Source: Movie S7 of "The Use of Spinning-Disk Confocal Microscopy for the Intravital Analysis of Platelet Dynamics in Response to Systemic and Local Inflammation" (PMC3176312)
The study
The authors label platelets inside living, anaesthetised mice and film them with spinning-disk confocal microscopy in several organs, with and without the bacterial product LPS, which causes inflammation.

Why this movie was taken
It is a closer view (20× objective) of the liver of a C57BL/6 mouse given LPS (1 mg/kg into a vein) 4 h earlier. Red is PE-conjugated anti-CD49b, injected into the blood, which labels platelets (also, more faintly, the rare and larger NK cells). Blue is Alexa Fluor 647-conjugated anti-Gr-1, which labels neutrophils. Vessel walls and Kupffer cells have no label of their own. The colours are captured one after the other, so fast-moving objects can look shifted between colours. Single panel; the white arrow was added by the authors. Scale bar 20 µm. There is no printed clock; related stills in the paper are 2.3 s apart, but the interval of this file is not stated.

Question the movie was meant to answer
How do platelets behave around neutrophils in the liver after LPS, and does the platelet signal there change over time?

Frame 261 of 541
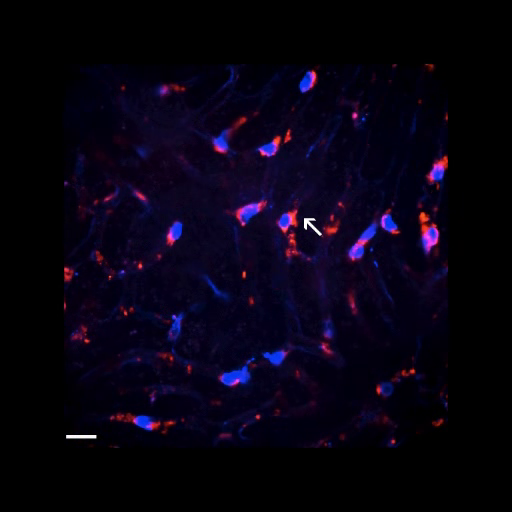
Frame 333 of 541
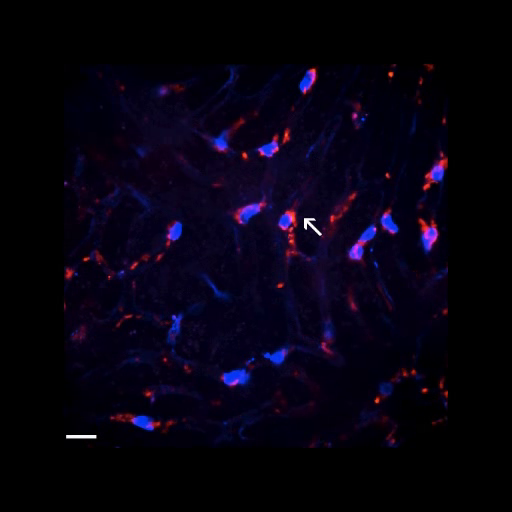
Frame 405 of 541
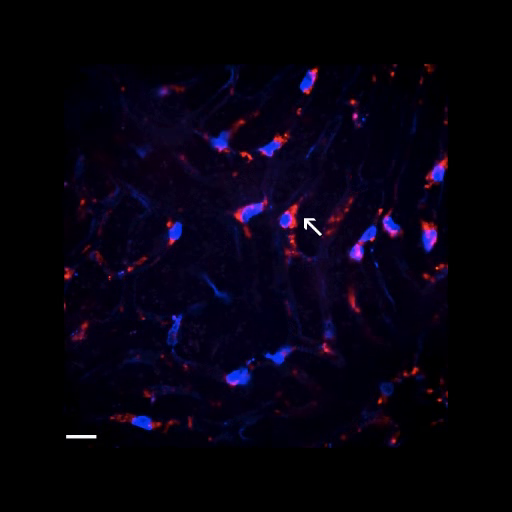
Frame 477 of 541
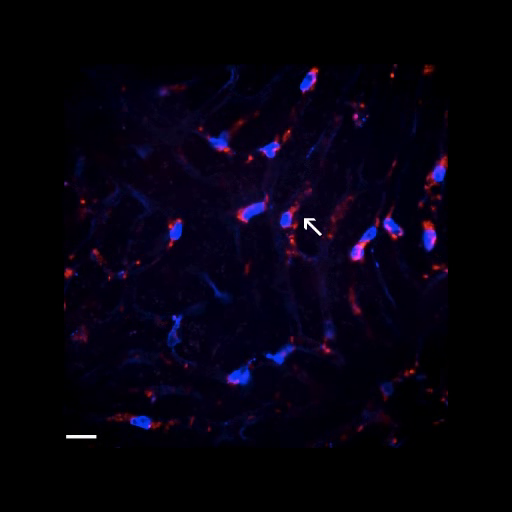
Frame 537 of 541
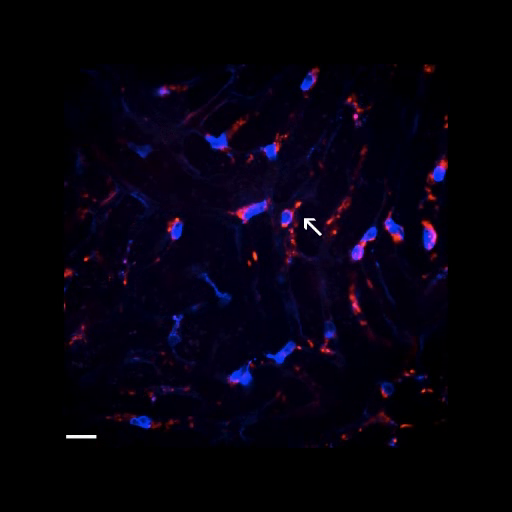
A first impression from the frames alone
The most durable platelet rim fails in a step while the trail on the same cell survives. Seen: the rim is dense at 429, granular by 441 and still thick at 475, then much dimmer at 477. It is sparse at 506, with some flank beads back by 521. The trail on the other side persists as beads throughout. A step between adjacent captured images, confined to one side of one cell, is hard to explain by bleaching. Known: platelet aggregates can embolise under flow. Inference: contacts between platelets, or between platelets and the cell, loosened first (the granular stage) and then gave way together, while the trail has a different anchor, such as the vessel wall. Caveat: focus was poor around 477-491, so part of the dimming may be optical.

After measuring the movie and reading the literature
A platelet clump tears off, regrows, tears again
In one inflamed mouse liver, the platelet cap on the downstream side of one trapped white blood cell shrinks by about half within one image interval, probably a second case of the tearing-off that the authors already show on the same cell about two minutes earlier.

A neutrophil lodged in a liver sinusoid carries platelets on both sides: a cap pointing downstream and a beaded trail upstream. The first reader saw the cap fail abruptly late in the movie while the trail remained, and proposed that a durable rim loosened and then gave way.

The drop is there, but it is not confined to this cell. It falls between captures 470 and 476. The cap lost nearly half its platelet signal in one interval, while the cell's own label, position and sharpness held steady. In that same capture, however, three of the other 38 stable red patches fell as far, one of them on another neutrophil that recovered by 500. Stable deposits overall dimmed to 0.89. A shared dip in the red channel therefore contributes, and a brief flow change is possible. The arrowed cap differs in staying low until 530. The core of the trail matched the field at the step, although its foot lost a recent bead and the core dimmed later.

Two parts of the reading fail. The cap was not the most durable structure: it had already been lost at capture 176, when static deposits were unchanged, and had regrown by 440. And texture showed no loosening beforehand; it became more granular only after the loss.

Detachment remains the best account, at about 70%. The first loss visibly separates and moves along the channel. At 476 no released clump is seen, only weak signal downstream for two captures. That is unusual (3 of 88 pairs) but much smaller than the loss. Flow as the cause, the molecules involved and any separate anchor for the trail are untested; a z-stack would be needed to exclude rolling out of plane.

The authors already report the process. They say aggregates are 'continually expanding and sloughing off' and that this arrow marks one tearing off a neutrophil. Figure 2E shows the earlier loss on this very cell, with the trail still in place. Figures 3, 4, S5, S6 and S8 do not time shedding. Losses are ordinary here: 6 of 15 neutrophils had at least one, and they are visible in two further LPS movies, S5 and S10. The untreated movie had too few stable deposits to test absence.

What remains as new is small: at 1 of 15 neutrophils, in one mouse, the same side lost a cap, regrew it and lost it again 50 captures later, about 117 s at the paper's interval. Two events do not make a cycle.

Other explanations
1. Shared optical or red-channel dip as the main cause (about 15%; certainly a minor contributor). For: median static patch 0.89; another neutrophil's platelets halved at 476 and recovered by 500. Against: trail core 0.92, blue sharpness unchanged, arrowed cap did not recover by 530. Red focus can differ from blue focus, so the Gr-1 control is not decisive.
2. Cap rolled out of the single image plane while attached (about 10%). The authors say aggregates 'flow' over neutrophils. Needs a z-stack; cannot be run.
3. A brief change in flow across the field, stripping platelets from several sites together (a variant of detachment). Would fit 2 of 15 cells at 476; flow was not measured.
4. Contacts between platelets loosening first (the reader's mechanism): tested by granularity and centroid and came out against it.
5. Bleaching, drift, saturation or codec (under 2%): checks.

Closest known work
PMC3176312 (source; opened): nearest. Same cell, same structure, same process. Left as new: only that the same side regrew its cap and lost it again 50 captures later.
PMC10906226 (opened by keyword passages): neutrophil-platelet aggregates form in situ and grow to occlude lung microvessels in smoke- and flu-exposed mice; growth is the same kind of thing, repeated shedding from one cell is not in the passages read.
PMC4221155 (opened by keyword passages): anchored extracellular traps with platelet aggregates in LPS mice, including liver sinusoids; a possible trail anchor, no shedding test.
PMC1550823 (abstract opening only, not opened): platelet and leukocyte adherence in septic rat liver.

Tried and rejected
Drift, bleaching, clipping and duplicate frames. Loosening before the loss, by granularity and by centroid: both against. The claim that the step is confined to one side of one cell: against, since another neutrophil and two small clusters also dropped at 476. Survey of all 15 stationary neutrophils: 6 had at least one sustained sector loss, 9 losses in all, so losses are common here. The patch detector missed the 176 event, so its counts are not rates. Several first control boxes were empty (nan) and were replaced by automatic stable patches.

